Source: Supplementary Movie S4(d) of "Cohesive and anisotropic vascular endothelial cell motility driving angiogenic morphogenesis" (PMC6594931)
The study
The authors culture pieces of mouse thoracic aorta in type I collagen gel with VEGF (50 ng/ml), so that endothelial cells form a sheet around the explant and sprout branches. They track individual cells and compare their movements with a mathematical model.

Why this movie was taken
It is one of five movies, S4(a)-(e), from different parts of isolated branches. On day 4 or 5 the explant and the basal endothelial sheet were cut away with a scalpel and replaced with fresh collagen gel and medium, so that no cells could enter from the sheet. Single grey-scale panel: fluorescence of the live dye SYTO 16, which the authors use to label endothelial nuclei selectively. Confocal microscope, 10x objective. The methods give one image every 3 or 5 min; which applies here, the time since cutting and the scale are not stated. No clock, scale bar or cut line is visible in the supplied frames.

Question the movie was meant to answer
How do individual endothelial cells move within branches, and what happens to the branches, once the supply of cells from the basal sheet is removed?

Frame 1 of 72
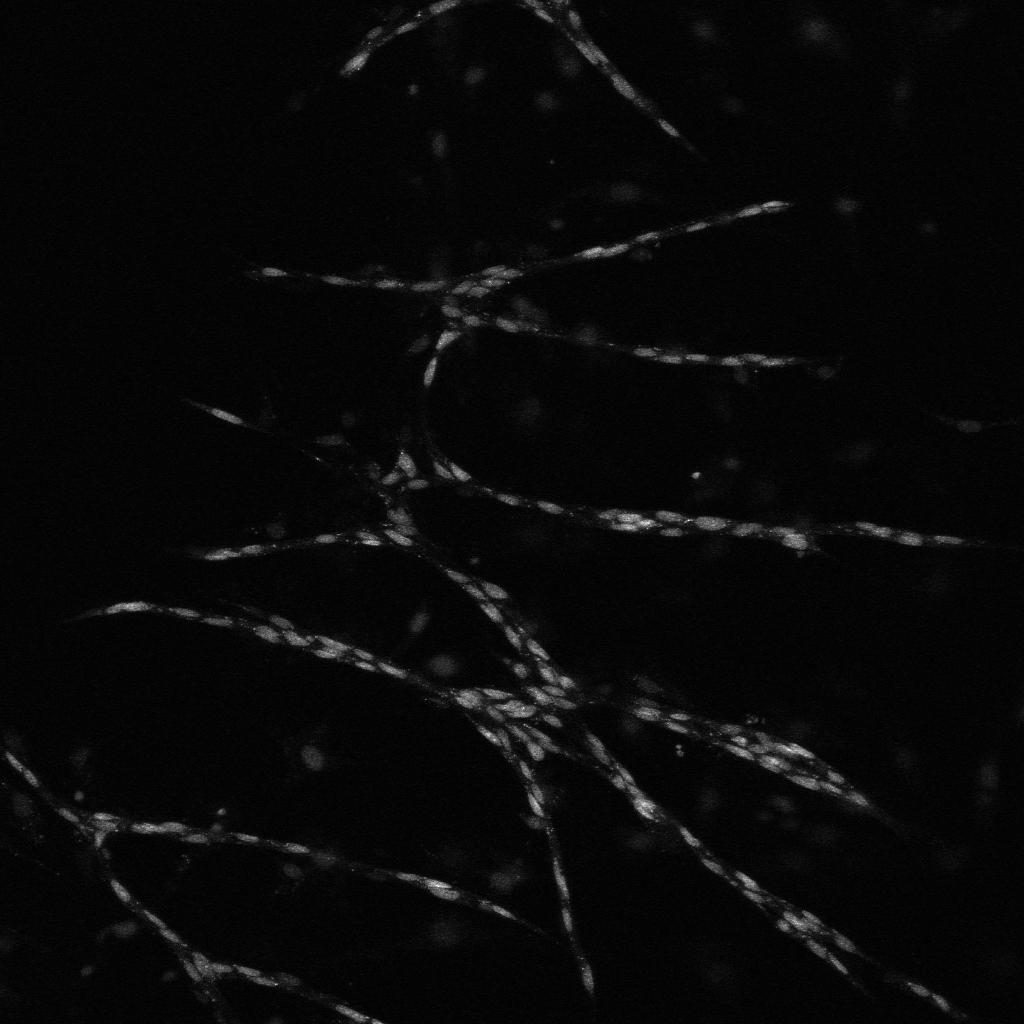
These are angiogenic branches of aortic endothelial cells, growing through collagen under VEGF and now cut off from the basal sheet that fed them. Endothelial cells in such sprouts normally pull on the matrix with protrusions at the tip while staying joined to their neighbours. In other sprouting models they also crawl past one another, forward and backward, and exchange the tip position. With entry from the sheet blocked, any further elongation must draw on cells already in the branches, by redistribution, stretching or division. The experiment asks whether they keep moving, and whether branches lengthen, thin or break as a result.

SYTO 16 shows the cells still organised as a connected network, with most nuclei elongated along the branch axis, as expected of cells aligned with their path. Cells lie nearly single file in slender branches, where faint tapering extensions beyond the last nuclei probably mark leading protrusions. They pack several abreast in thicker segments and at the central junction, a possible local reserve. Between these lie nucleus-poor stretches, such as the curved link between the upper and middle junctions, so density is already uneven. Blurred nuclei around the branches may be out-of-focus endothelial cells or other aortic cells. Direction of movement cannot be judged yet.

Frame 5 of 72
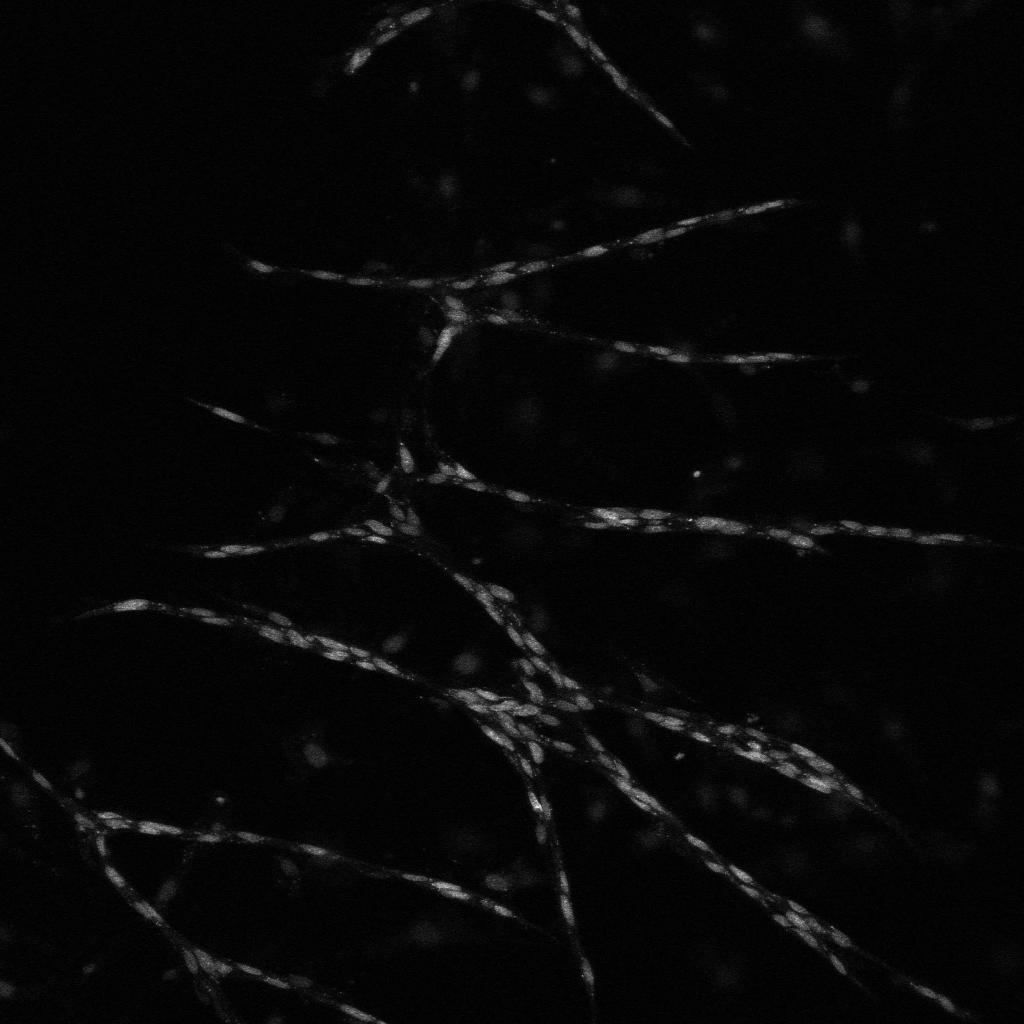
The endothelial cells keep moving without supply from the sheet, and they move in both directions along the branches. In the long branch running outward from the middle junction, the two innermost nuclei shift back toward that junction, widening the gap to the packed group beyond. In the thick branch leaving the central junction, the innermost nucleus moves outward, toward the crowded distal cells. Neighbouring branches therefore do not share one flow. Each cell probably sets its own direction by Rac-driven protrusion at one end, while junctions keep it attached to its neighbours.

At the upper junction, the packed cells spread into a more single-file line continuous with both upper arms, consistent with redistribution from a local reserve. The nucleus in the curved link moves up toward this junction, leaving the link even poorer in nuclei, a possible site of future thinning. Branch ends change little, and the topmost branch's tapered end shortens slightly, so this movement has not yet produced clear elongation. No branch has visibly broken.

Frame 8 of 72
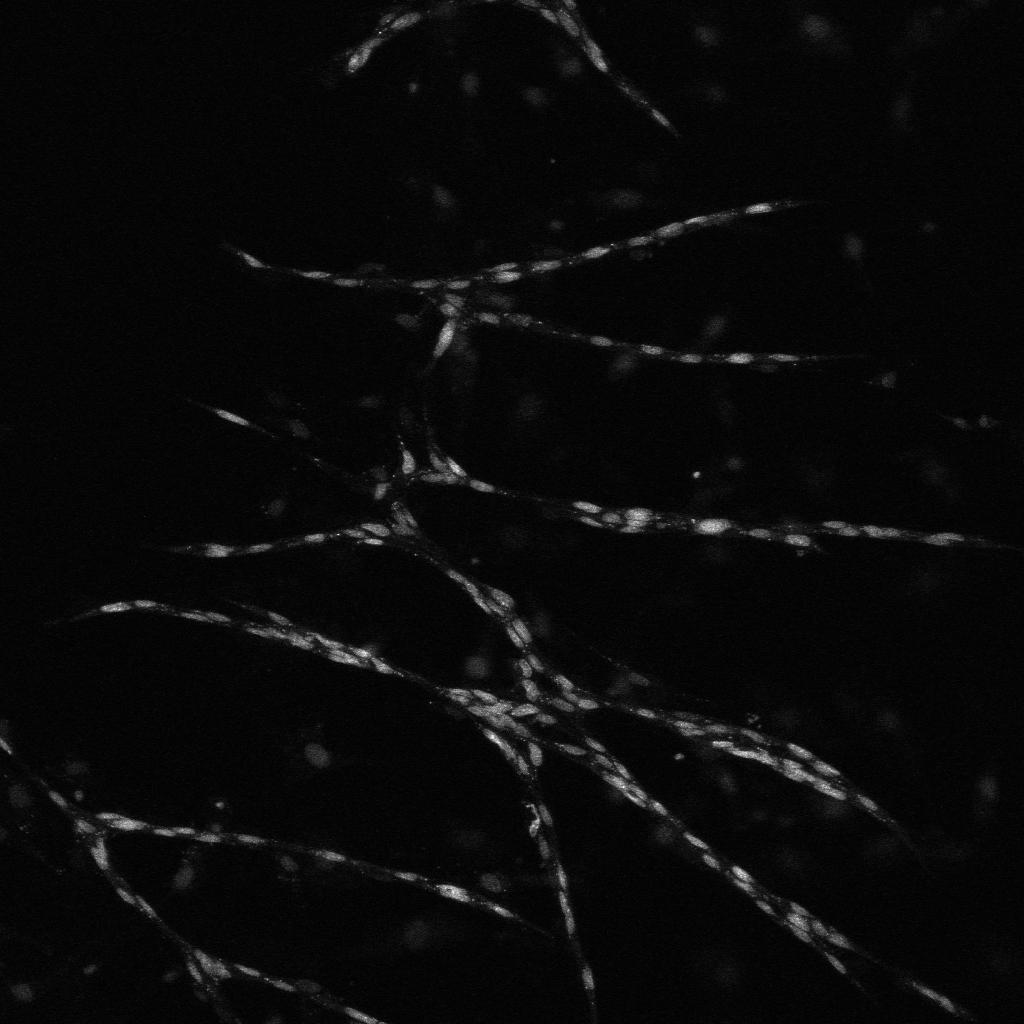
Several branches now lengthen without new cells. The thick left branch, the upper left arm and the two branches reaching outward from the upper and central junctions all extend their tapered ends, so the leading cells are probably pulling on collagen. The rest of each branch does not simply follow. In the lower right arm of the upper junction, clustered nuclei spread inward into an evenly spaced file while the tip advances. The crowded branch from the central junction likewise sends its foremost nucleus outward as its innermost nuclei move back, reversing the earlier shift.

Elongation is not universal: the topmost branch's end keeps shortening. In the long middle branch, the two innermost cells continue back toward the junction, and the packed group spreads that way.

A nucleus that lay within the descending branch condenses into a bright, hooked body bulging from it, probably a dying endothelial cell; a passing immune cell is not excluded. At the far right margin, an isolated spindle-shaped cell divides: its chromatin forms a compact plate across the cell's long axis, parts into two bars, then becomes two separate daughter nuclei, all within about three frames. It lies outside the branches and may not be endothelial, so it adds no proven supply.

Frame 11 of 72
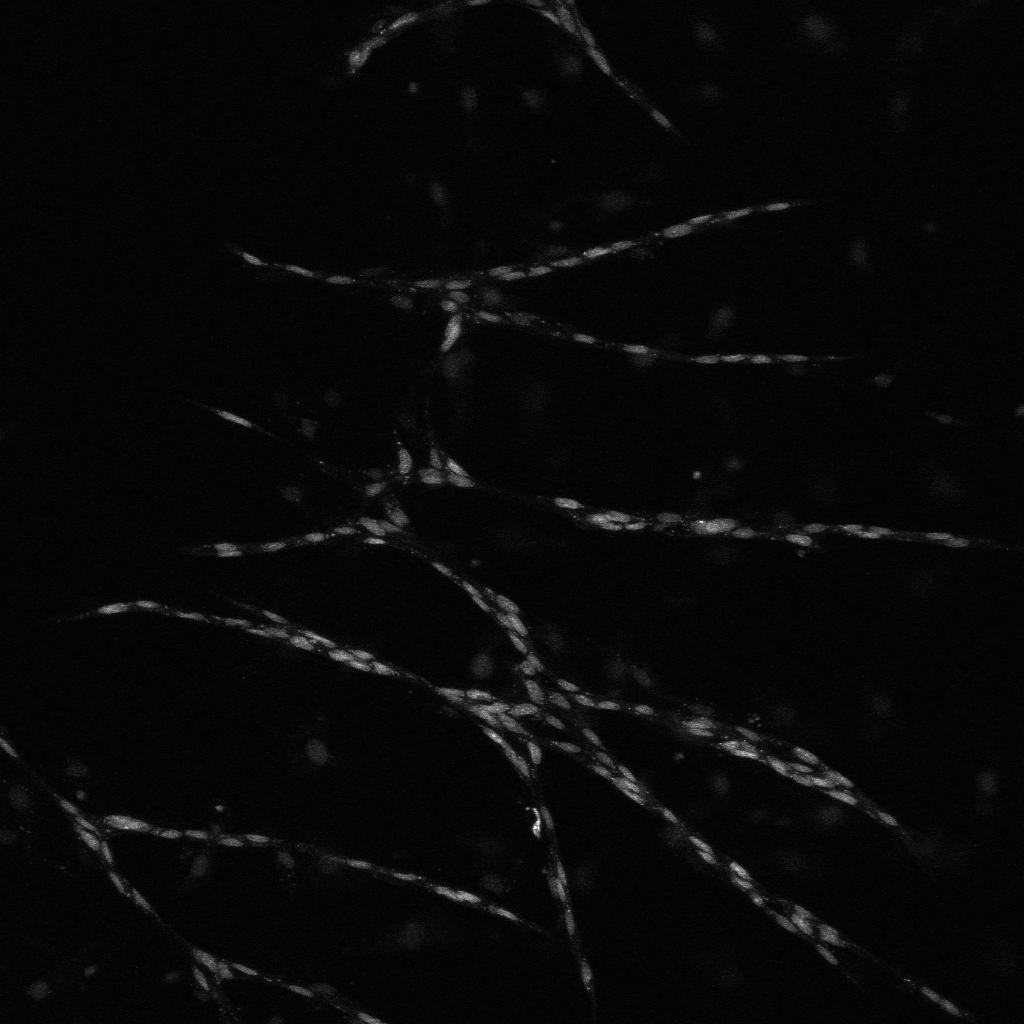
The endothelial cells keep redistributing while their branch ends mostly stall, so movement along a branch and elongation are separable. In the upper right arm the foremost nucleus moves closer to a tip that barely advances, probably catching up with its own protrusion. In the upper left arm, following nuclei move outward while the tapered end holds its earlier gain.

Diverging cells open gaps within single branches. In the lower right arm, the two inner single-file cells move back toward the upper junction while the distal group shifts outward, so the even file breaks into separate groups as the leading nucleus edges toward the tip. The middle branch's packed group keeps spreading inward. The crowded branch does the reverse: a junction cell and the foremost nucleus both move outward, and its tip advances.

The condensed body stays put as neighbours move, weakening the passing immune cell idea. The two daughters at the right margin move far apart and take on ordinary, dimmer interphase nuclei, which confirms a completed division.

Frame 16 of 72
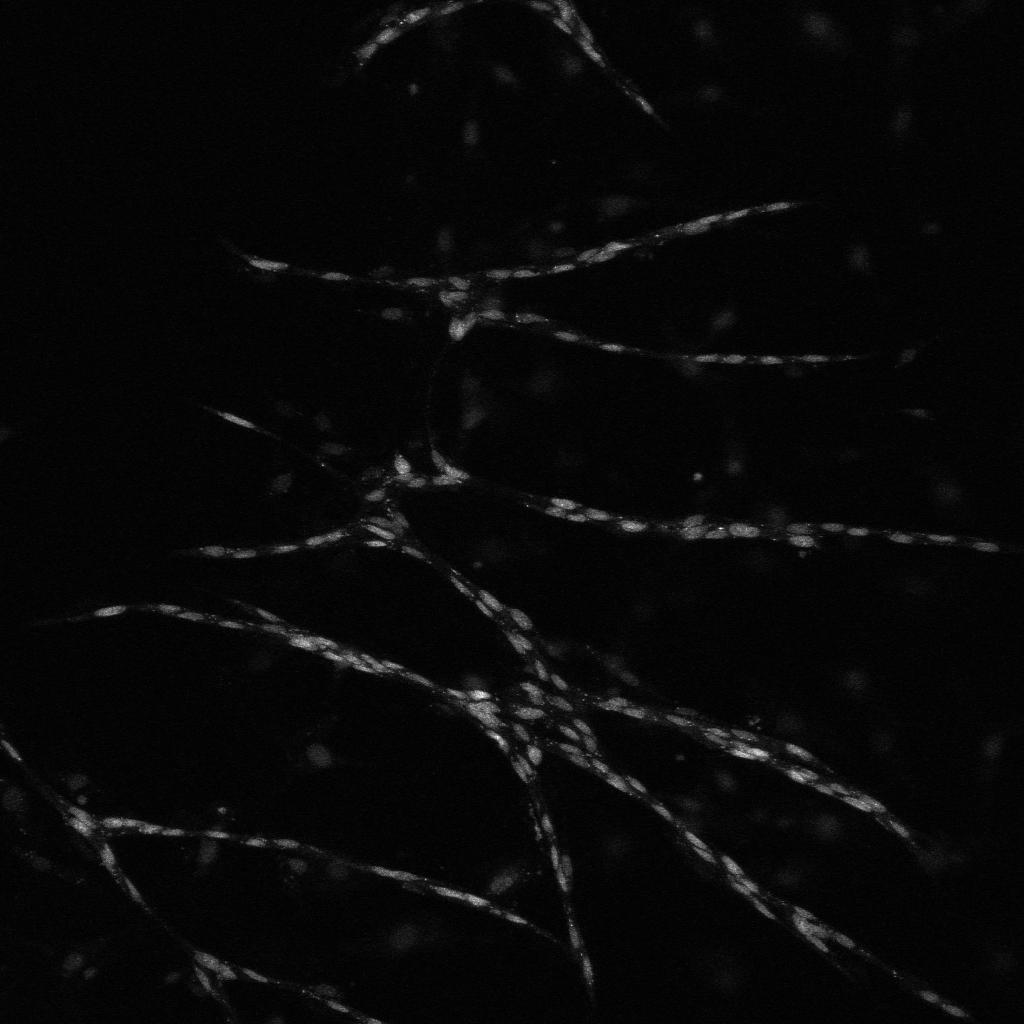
The condensed body beside the descending branch breaks into a string of small fragments, then dims to a faint string while the neighbouring nuclei stay intact. This favours local endothelial cell death, though a shift out of the focal plane could contribute to its fading. The branch remains continuous.

Elsewhere, leading protrusions and the nuclei behind them part company. In the thick left branch the tapered end extends, but the foremost nucleus holds its place and the second falls back. In the upper left arm the foremost nucleus retreats although the tip stays out, and the follower comes up to overlap it, so extension probably reflects local protrusion rather than pushing from behind.

The lower right arm keeps lengthening as distal cells advance and inner ones keep moving back. The crowded branch also shifts its leading group outward, while the topmost branch continues to retract. The curved link now persists as a nucleus-free thread, probably stretched cytoplasm, still unbroken.

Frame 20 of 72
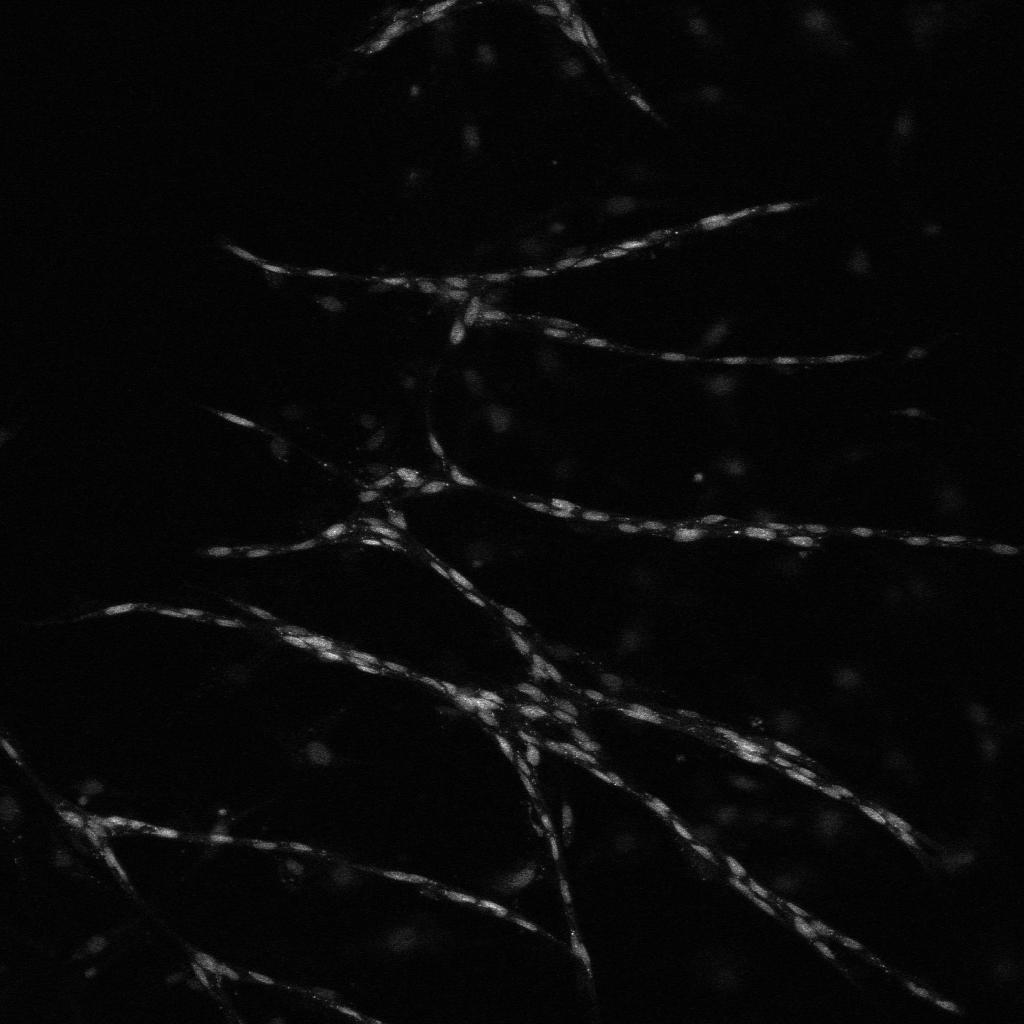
Endothelial cells begin to repopulate the curved link between the upper and middle junctions: a nucleus moves up from the middle junction into its lower end. The thread I described as nucleus-free therefore still serves as a track, and thinning there is at least partly reversible so far.

At the upper left arm's tip the two leading cells appear to trade places: the retreating leader and the advancing follower lie side by side, then separate with the follower in front near the tip and the old leader continuing inward. In other sprouting assays endothelial cells also compete for the tip position (PMC4654812). A meeting and rebound is less likely, because each nucleus keeps its own side of the branch and its own direction.

Within branches, cells keep spreading apart. In the middle branch the packed group loosens as inner cells move toward the junction and the foremost nucleus advances. In the lower right arm the distal file spreads while its tip extends slightly. Leading nuclei of the thick left and long lower right branches slip back.

Beside the descending branch, one nucleus separates sideways and moves back toward the central junction. It may be a cell loosening its contacts or starting a side branch, or a neighbouring non-endothelial cell. No branch breaks.

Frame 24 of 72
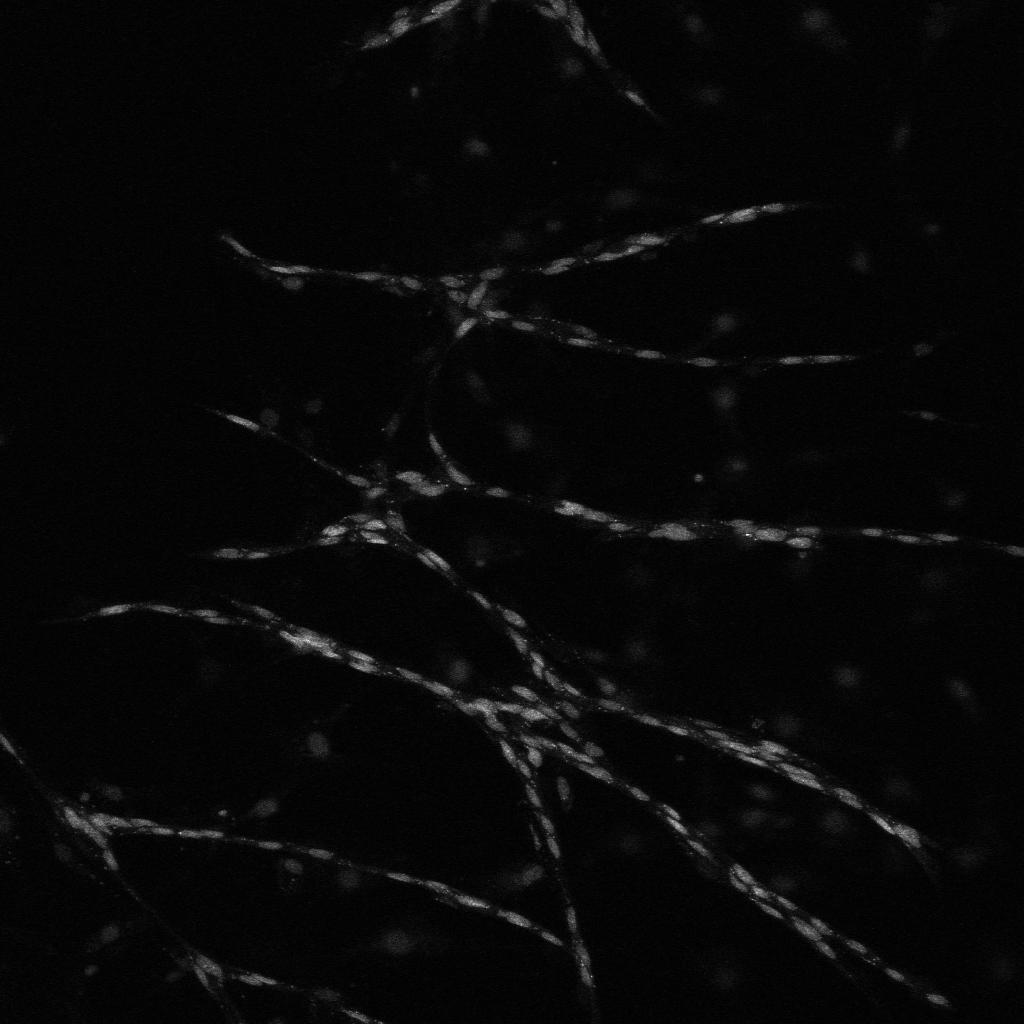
The endothelial cells are still trading places within a fixed supply, so one stretch of branch gains cells as another thins. In the middle branch, the innermost cell crawls steadily back to the junction while the foremost advances. In the lower right arm, inner cells retreat and open a gap behind the leading pair, and the tip shortens slightly. A nucleus now sits in the formerly sparse base of the thin branch left of the middle junction. Refilling of the curved link stalls, with its lower nucleus nearly stationary.

Tip behaviour also differs: the crowded and descending branches push outward, while the topmost and long lower right branches retract. The leading nuclei of the lower left network's long branch advance to where its tip meets the descending branch. This could be early anastomosis, or overlap at different depths.

The sideways cell keeps moving toward the central junction, without visible side-branch growth. Another dim cell approaches the upper left arm and comes alongside it, possibly a supporting cell or macrophage. No branch breaks.

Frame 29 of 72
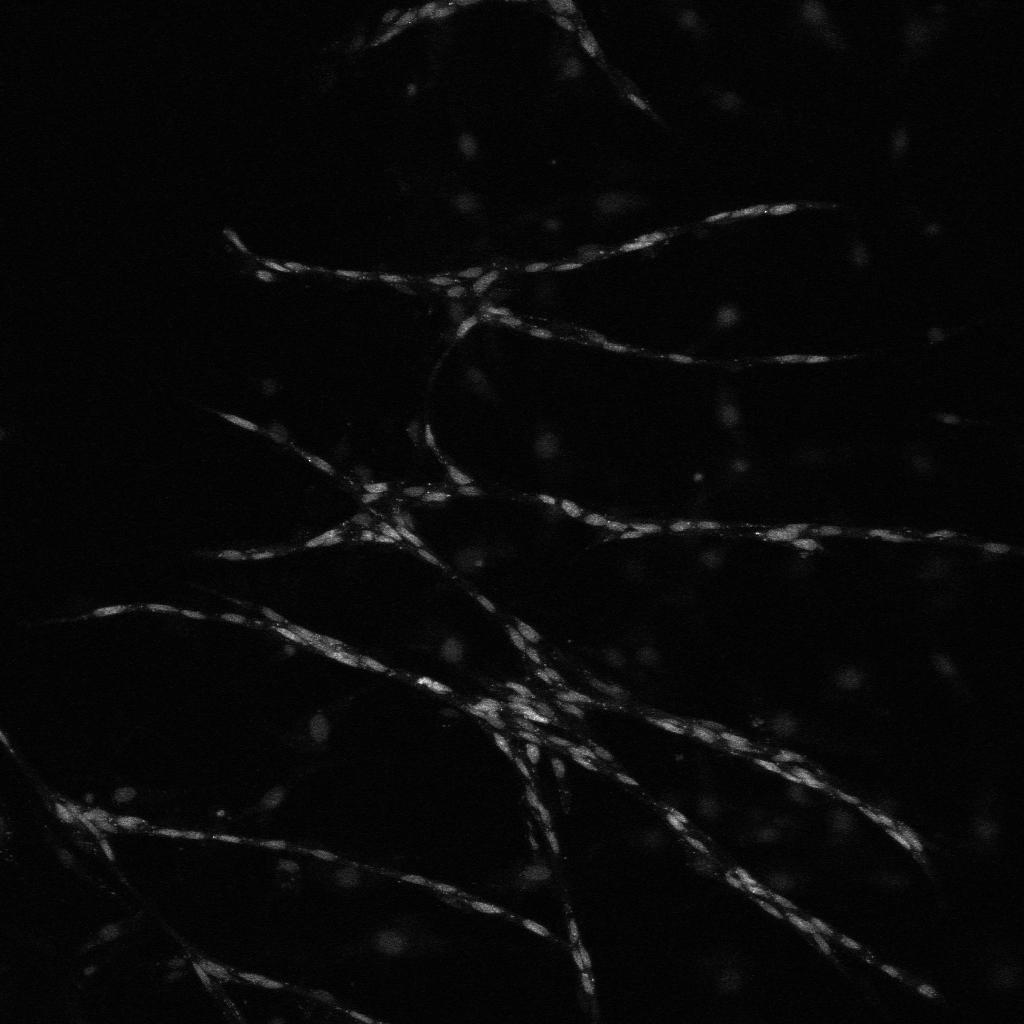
The endothelial cells now part company within a connecting branch: between the middle and central junctions, upper cells crawl back to the middle junction while lower ones move toward the central one, leaving a sparser stretch spanned by only one small nucleus. The lower right arm thins the same way as its inner cells retreat. At its tip the two leading cells exchange places: the shorter, brighter follower meets the longer, dimmer leader, overlaps it and emerges ahead.

At the lower left contact, the leading nucleus crosses into the descending branch and lies side by side with a nucleus there, leaving a thin process back to the next cell. This favours a joined path over mere overlap in depth, but a shared lumen cannot be seen.

In the thick left branch, near the central junction, two nuclei meet and overlap in one very bright body. Overlap would explain much of the flash, though condensing chromatin, from mitosis or early death, is not excluded.

The upper right and thick left tips advance, while the long lower right branch shortens. The middle branch puts out a short tapered side process with a small nucleus at its base, possibly a new sprout. The sideways cell keeps nearing the central junction, trailing a thin tail, and the dim cell travels outward along the upper left arm.

